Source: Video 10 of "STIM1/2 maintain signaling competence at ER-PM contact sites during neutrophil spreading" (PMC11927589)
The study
The authors delete the ER calcium-sensor proteins Stim1 and Stim2 in mouse myeloid cells and test what this does to calcium signals, ER-plasma membrane contact sites, actin and cell shape as neutrophils settle on a surface.

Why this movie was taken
It is the wild-type control (no Cre, Stim1 and Stim2 intact) for live imaging of actin; a companion movie shows Stim1/2-deficient cells. Bone marrow neutrophils were loaded with SiR-actin, a live probe for actin filaments (brighter where filaments assemble), and dropped on poly-L-lysine-coated glass without added chemoattractant. Single panel: transmitted light (DIC, per the caption) in grey with SiR-actin overlaid. The caption calls SiR-actin red; the frames show blue-purple, magenta and yellow-white, probably low to high intensity, but no colour key is given. 63× per the caption; one frame every 2 s, printed clock (min:s) 00:00 to 03:58. Scale bar 5 µm.

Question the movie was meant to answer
How do actin filament signal and cell shape behave over time, and where in the cell, in wild-type neutrophils on this surface?

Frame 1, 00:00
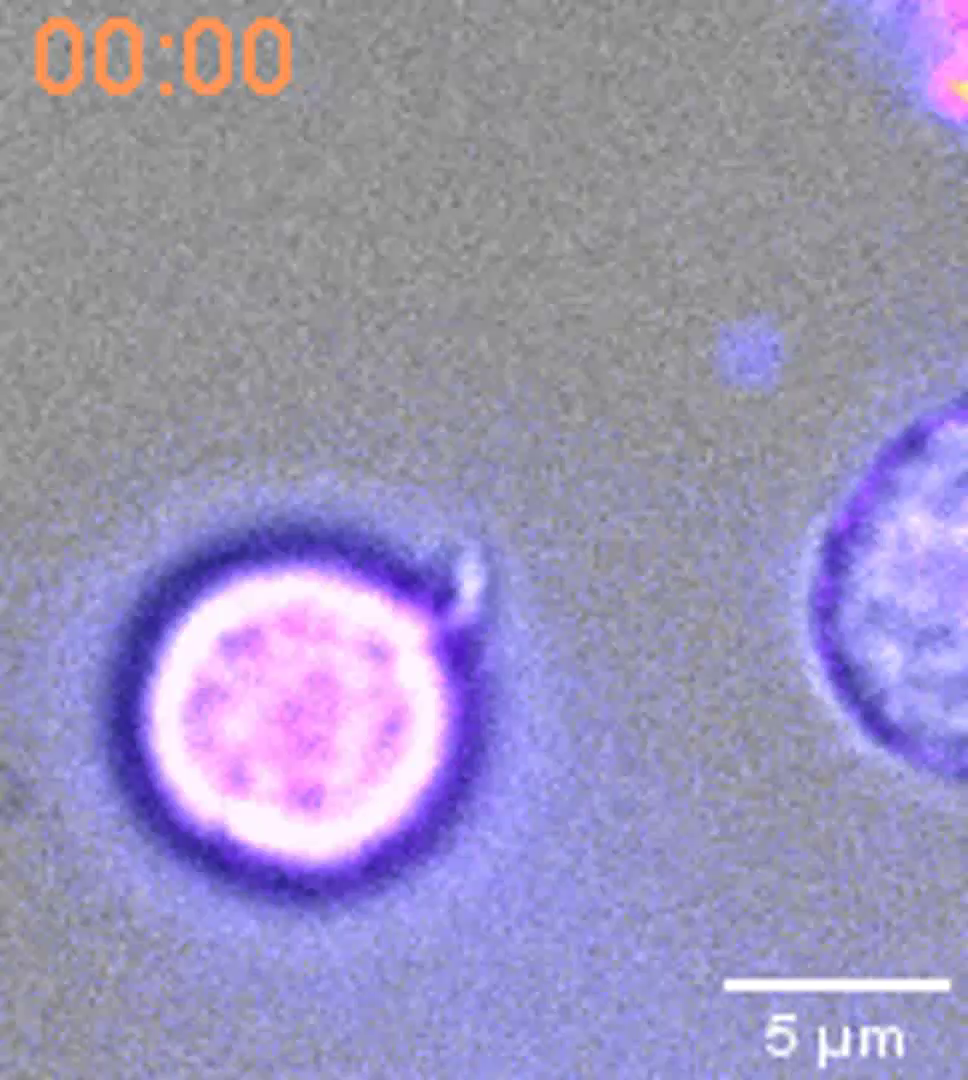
These are wild-type mouse neutrophils, short-lived white cells whose shape is set by a thin actin cortex under the plasma membrane. In neutrophils generally, Arp2/3-driven branching of filaments pushes out lamellipodia, while myosin II pulls on the cortex and retracts the rear. Adhesion can trigger this remodelling. Poly-L-lysine holds the negatively charged cell surface by electrostatic attraction, so a cell can settle and spread without added chemoattractant. Stim1 and Stim2 sense falling ER calcium and open Orai channels at ER-plasma membrane contacts. Both are intact here, so this movie gives the normal actin behaviour against which Stim-deficient cells can be judged.

The fully visible neutrophil is still round, about 7-8 µm across, and has probably only just settled: it has no lamellipodium and no clear front or rear. Its SiR-actin signal fills the cell body without one dominant patch, although the thick bright rim is partly light refracted by a spherical cell, so it cannot be read simply as dense cortical actin. One small projection at its edge may be a fold, microvillus or early protrusion. The partly visible neighbour beside it has a thinner outline and signal along its margin, perhaps because it is flatter, while a third cell at the field's corner has stronger local actin signal.

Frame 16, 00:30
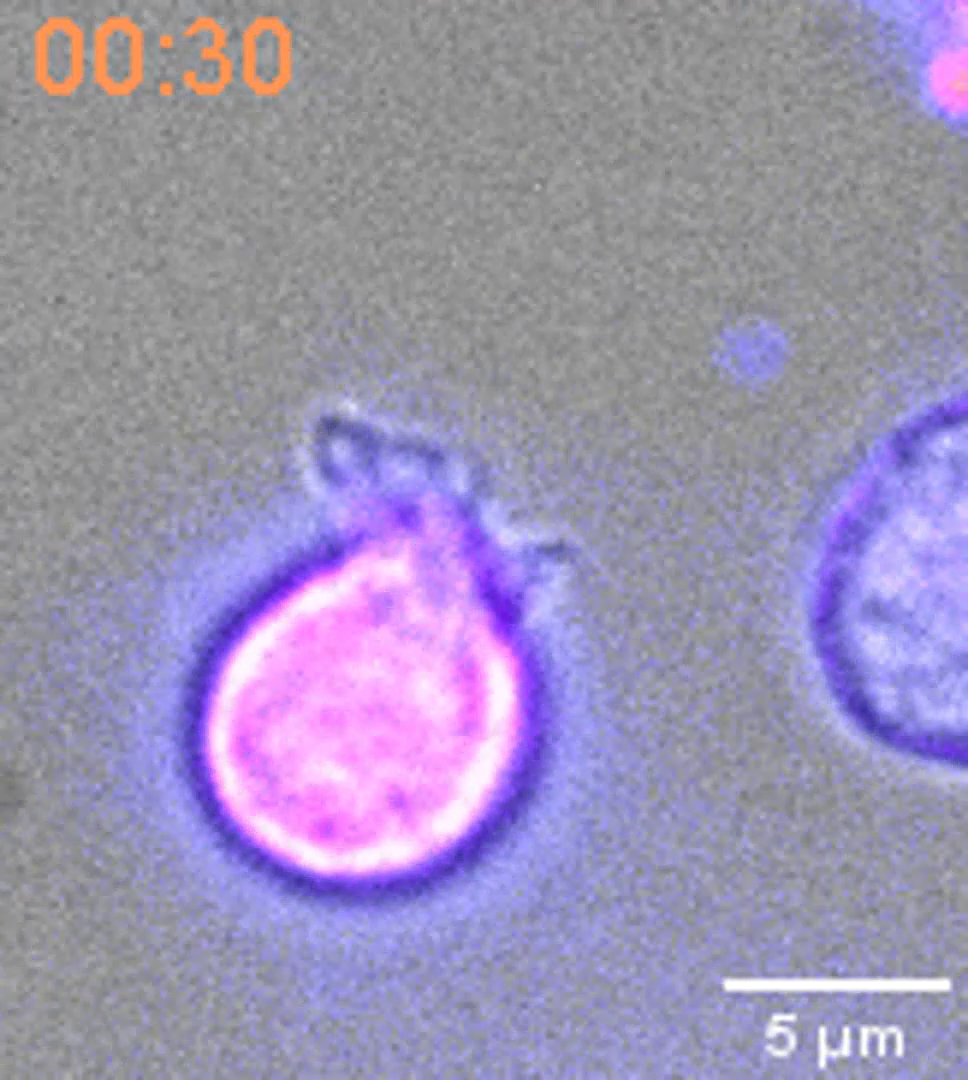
The round neutrophil is breaking symmetry: the small projection noted at 00:00 now looks like the start of a protrusion, because the growth begins there. Within 10 s it becomes a ruffled tuft, and by 00:30 folded, thin membrane reaches about 2-3 µm beyond the body, with a smaller fold beside it. Over the same first 10 s the still-round body slips about 1 µm away from the tuft, most of it in the first 2 s, while the neighbour stays put. The cell is therefore probably still loosely held and rocking on the surface. After about 00:20 the body tapers into the protrusion, becomes pear-shaped and shifts back about 1 µm toward that side. Protrusion therefore comes first, and the body follows.

SiR-actin extends into the neck and protrusion base, while the outermost folds carry little signal. Local Arp2/3-driven branching probably pushes the membrane out. The weak tip signal does not argue against this, since a thin sheet holds few filaments and SiR-actin may lag in labelling new ones. A pressure-driven bleb is less likely, as the edge is folded rather than smoothly rounded. The neighbour barely changes, so this is one cell's own response rather than a shared shift.

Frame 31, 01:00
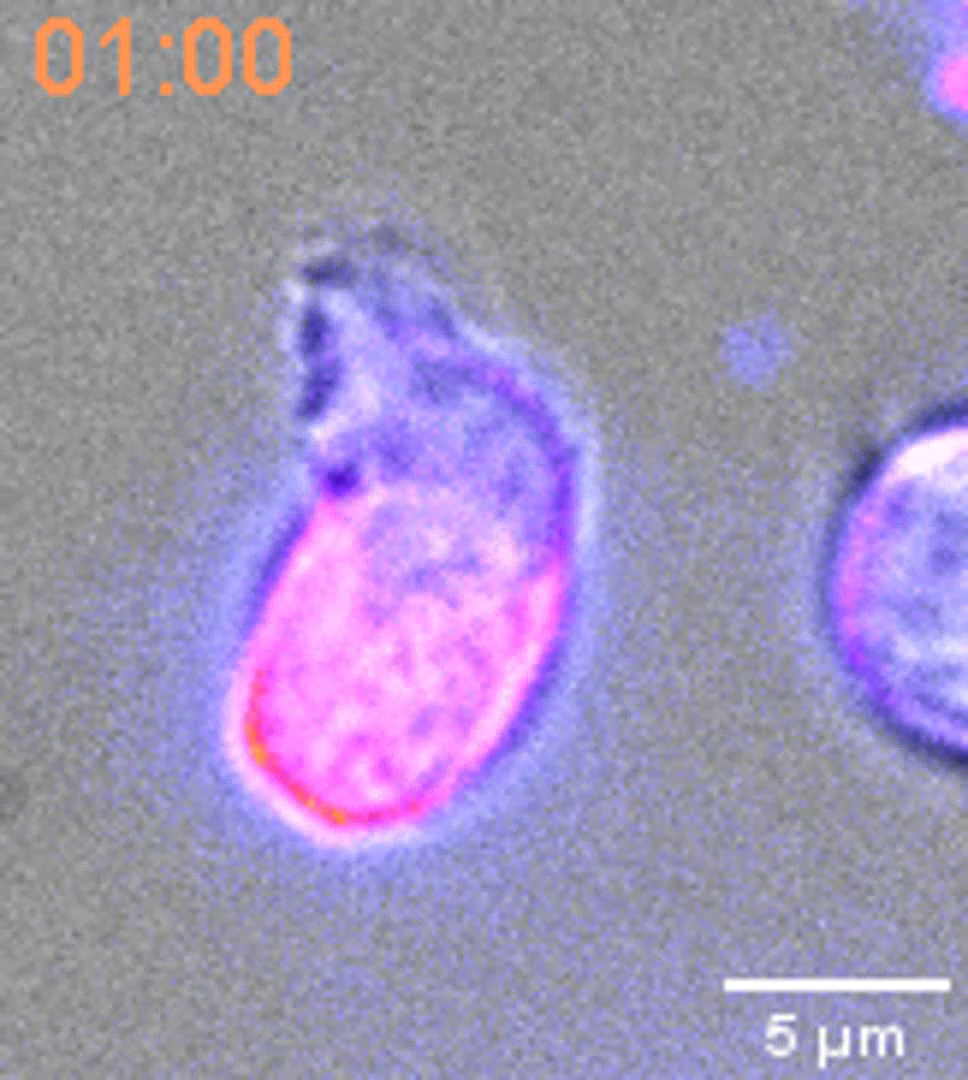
The neutrophil has now polarised, with a thin protrusive front and an actin-rich rear. A ruffled sheet spreads across the whole front by about 00:44, absorbing the smaller fold. The cell body then lengthens into it, so by 01:00 the cell is about 13-14 µm long. The tip has advanced roughly 4 µm in 30 s and the rear only about 1 µm, so this is mainly elongation so far.

From about 00:40, SiR-actin builds into an arc along the rear edge and becomes the strongest signal in the cell by 01:00, while the front stays weak apart from a line along one flank. A denser rear cortex, probably pulled by myosin II, would squeeze the body forward while Arp2/3-driven branching extends the front. Myosin is not labelled, however, and SiR-actin may favour stable rear filaments over fast-turning front ones. Because the arc sharpens on one edge only, general dye uptake cannot explain it.

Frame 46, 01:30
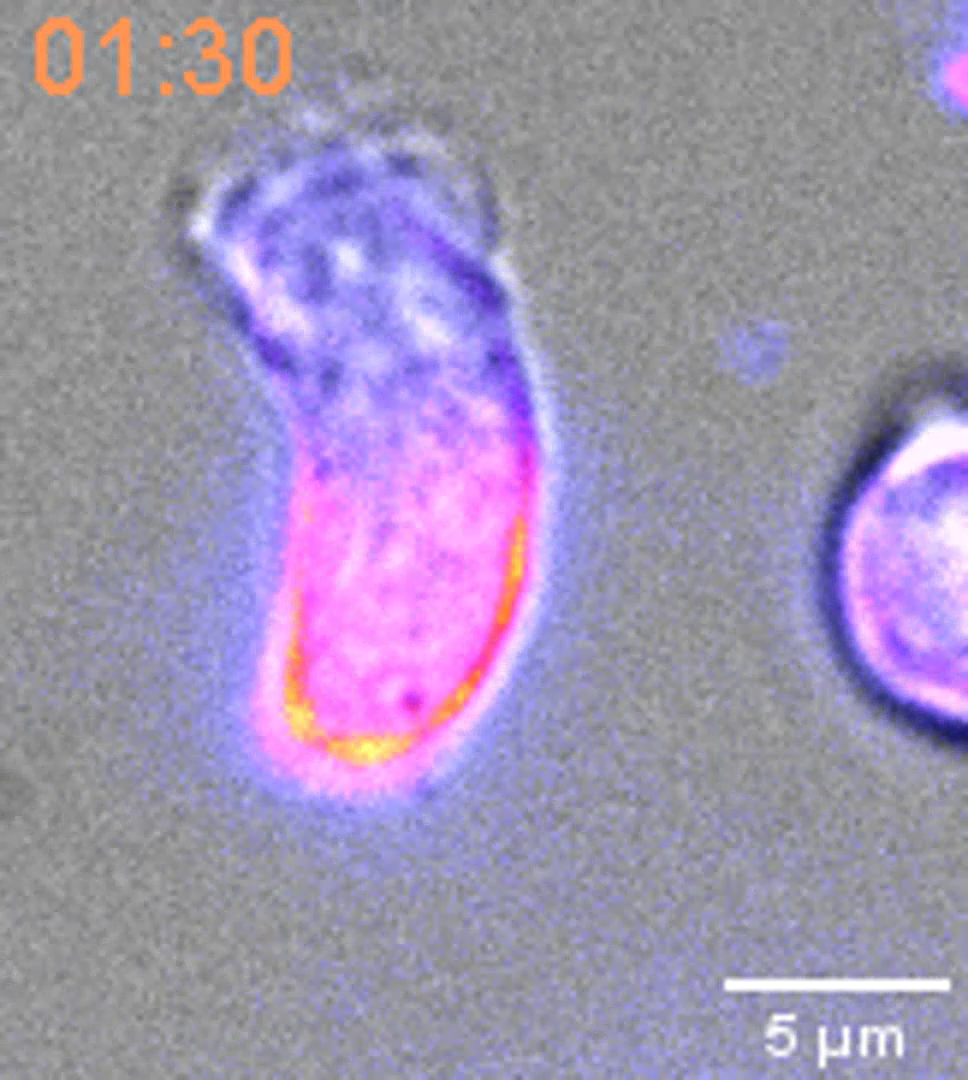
The neutrophil is strengthening its contractile-looking rear while the front becomes a broad leading sheet. SiR-actin first intensifies at one corner of the rear by about 01:04, then extends around the back and up the opposite flank, forming a U by 01:30. The body inside this U narrows by roughly 1 µm, and the rear retracts about 1 µm, mostly after 01:10. Myosin II pulling on a thickening cortex would explain both, though a narrower, taller cell could also put more cortex edge-on and look brighter.

The front advances another 2-3 µm, taking the cell to about 15-16 µm long. From about 01:20 it fans out as new thin folds open along its sides, widening the leading sheet from about 5 to 6 µm. Its SiR-actin stays weak, so branched assembly there remains inferred. Because the front still outpaces the rear, the cell is both stretching and beginning to move.

The neighbour also starts to change. Its thin outline becomes a thick refractive rim, its SiR-actin brightens first along the margin and then inside, and a small bulge grows from its edge by about 01:14. Rounding up into a taller cell could raise the signal without new filaments, so cortical assembly there is only a possibility.

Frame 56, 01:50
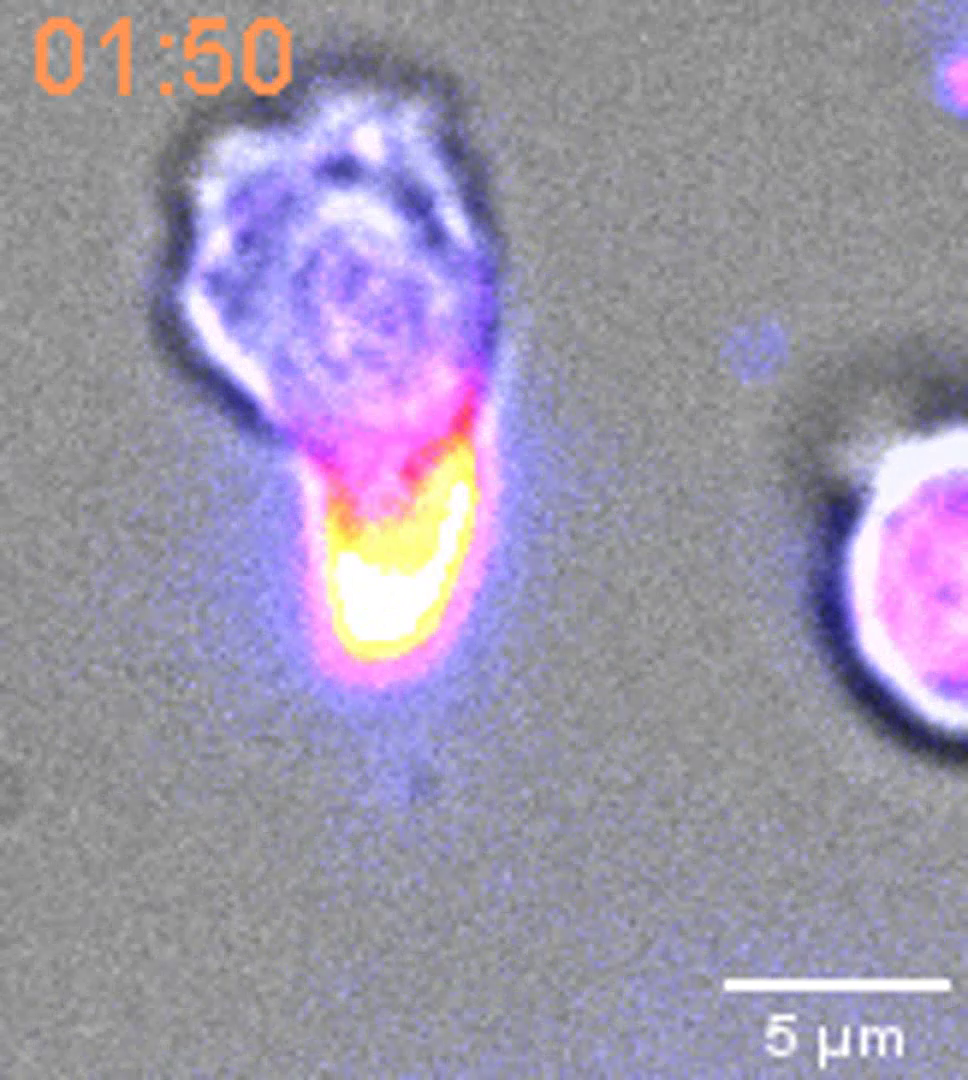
The neutrophil now contracts its rear into a narrow, actin-packed tail resembling a uropod, and retraction overtakes protrusion. The rear advances about 2.5 µm, faster after 01:40, while the tip gains about 1 µm by 01:40 and then falls back by about half of that, so the cell shortens to roughly 13 µm. SiR-actin remains a thin U until about 01:36, then thickens inward from the rear end, and by 01:50 fills the tail as a cap. Over the same period the tail narrows by 1-1.5 µm, leaving a waist below the swollen front.

The cell body is probably being squeezed forward by myosin II pulling on this network: a rounded mass now occupies the front, perhaps nucleus and cytoplasm. In chemoattractant-stimulated mouse neutrophils, filamin-A supports RhoA- and myosin-driven uropod retraction (PMC3808352), although neither is reported here. The stronger SiR-actin signal could reflect new filaments, old cortex gathered by contraction, or both; the display saturates, so these cannot be separated. The front keeps its ruffles and weak signal, so protrusion and contraction stay segregated.

The neighbour's bulge enlarges from about 01:44 into a blurred, actin-poor protrusion, possibly above the focal plane. The SiR-actin signal in its visible body keeps rising without gathering at one pole, so that cell is not visibly polarising its actin.

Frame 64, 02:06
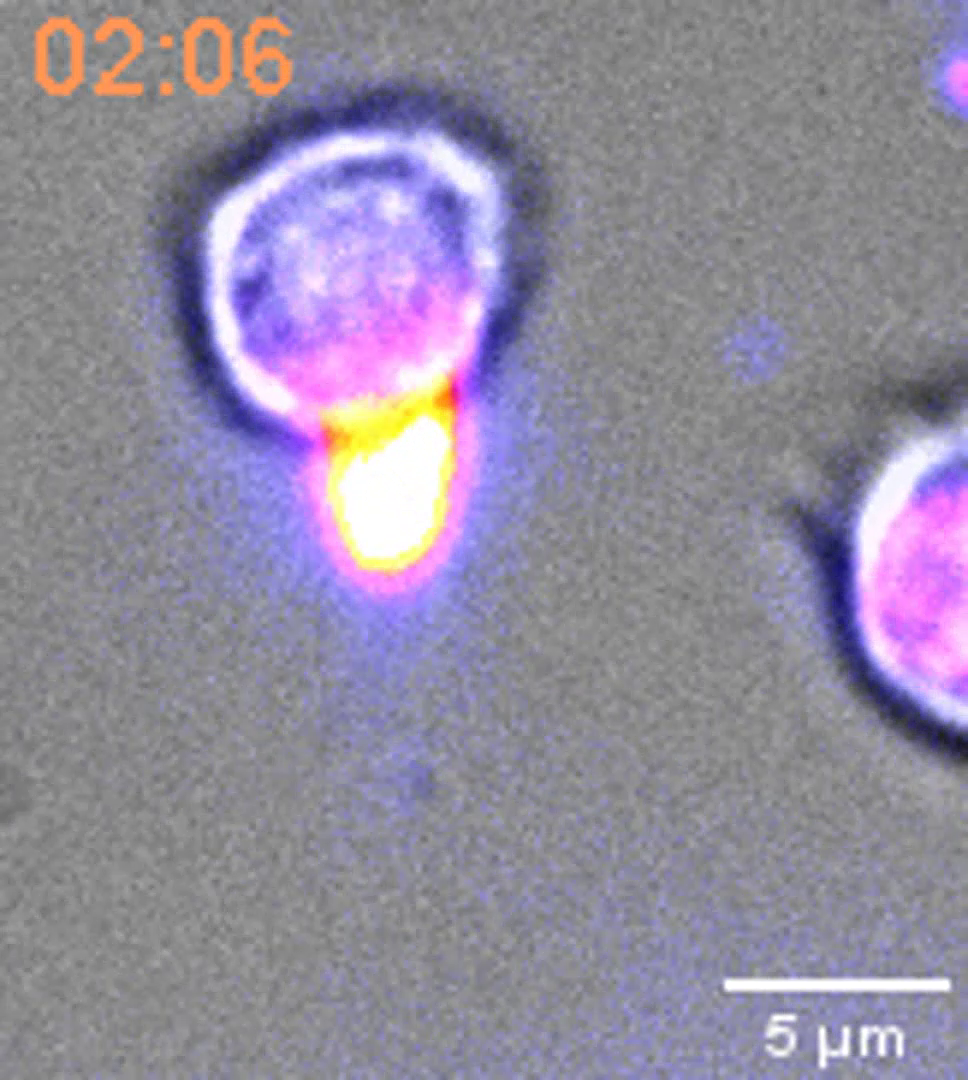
The neutrophil switches from elongating to shortening at both ends, as its front stops protruding while its rear keeps contracting. The leading ruffles persist at 01:52 but collapse by 01:56, leaving a smooth, nearly round cell body about 6.5 µm wide. The front edge falls back about 1 µm while the tail tip advances about 2 µm, so the cell shortens to roughly 10 µm. Contraction is therefore pulling in the tail without driving the front forward.

SiR-actin closes the hollow of the U and becomes a dense plug, ending abruptly at the waist. The tail also narrows and shortens, so compaction of existing cortex probably contributes to the brightening, although new assembly remains possible. Myosin II-driven pressure may have inflated the front and smoothed its folds; raised membrane tension or weaker Arp2/3 activity could equally have halted protrusion. A brief, faint fold on one flank does not grow into a new front.

The neighbour's protrusion also recedes by about 02:00, leaving a small pointed projection.

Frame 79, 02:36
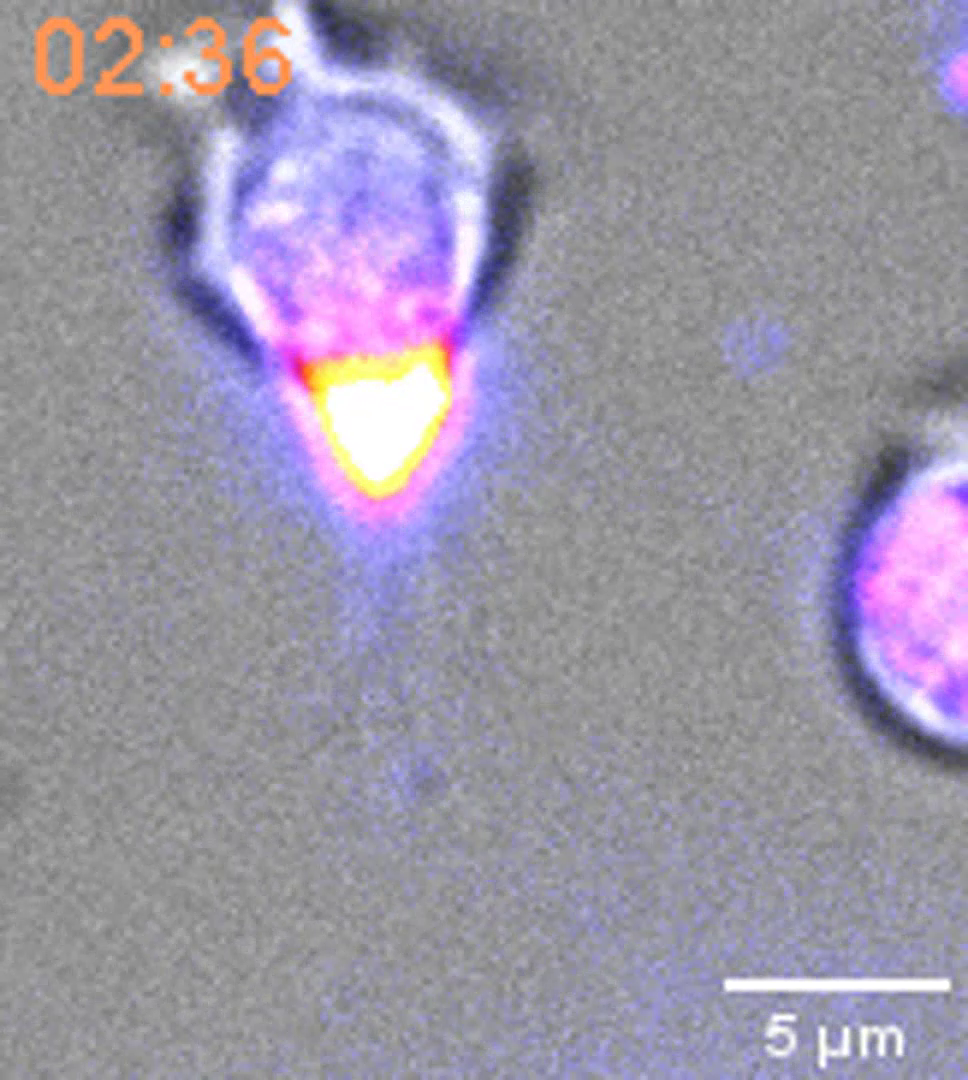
The neutrophil restarts protrusion while keeping its actin-rich rear, so the pause at 02:06 was temporary and polarity survived it. Small folds open on one front flank from about 02:12 and on the opposite flank by 02:20. The first set flattens by about 02:32, while folds on the other side of the front grow into a ruffle that reaches the edge of the field by 02:36. Competing Arp2/3-driven patches could produce this shift, with one winning, though SiR-actin stays weak in all of them.

The tail tip advances about 1.5 µm and the main body's front by a similar amount, so the cell now translocates rather than only shortening. The actin plug persists, but the waist broadens and the tail becomes a wedge, giving a smooth taper. Continued myosin II contraction could draw the tail into the body; eased constriction at the neck may also contribute. A faint streak behind the tail may be a retraction fibre or glow from the plug.

The neighbour's thin projection lasts until about 02:12, then withdraws, leaving its visible margin mostly round.

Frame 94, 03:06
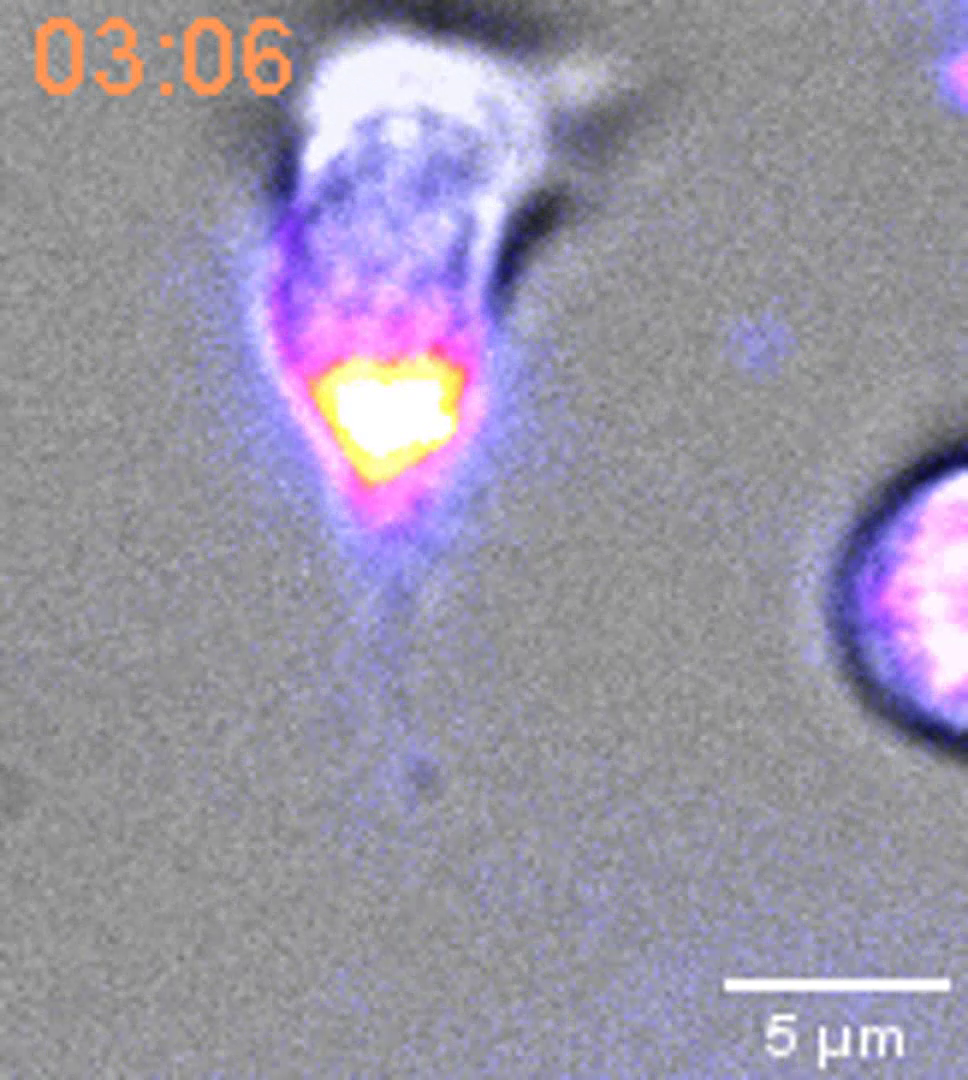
The neutrophil now changes direction at its front while its rear stays anchored, so steering continues as translocation slows. The flank ruffle seen at 02:36 falls back as a rounded lobe by 02:46 and is absorbed by about 02:54. The opposite flank first tries a short fold between about 02:38 and 02:44, which flattens. From about 02:50 a thin projection then grows nearer the tip on that same side, and by 03:00 the front leans that way as a broad sheet. By 03:06 the front has narrowed to about 5 µm, with a folded cap and a small side projection. Arp2/3-driven protrusion has probably shifted sides, succeeding only on the second attempt, although SiR-actin remains weak there.

The abandoned flank smooths and gains a modest SiR-actin line from about 03:00. A contractile cortex may be extending there, though an edge-on side wall would look similar. The tail tip hardly moves, and its saturated plug recedes slightly from the tip, suggesting network rearrangement or a pause in retraction. Rear adhesion may hold it; the faint streak behind persists.

The neighbour pushes out a low bulge until about 02:42 and withdraws it. From about 02:48 it shows a bright centre inside a broad dark rim, which is already fading by 03:06. Brief rounding up would explain this, and the bright centre is mostly refraction rather than added SiR-actin.

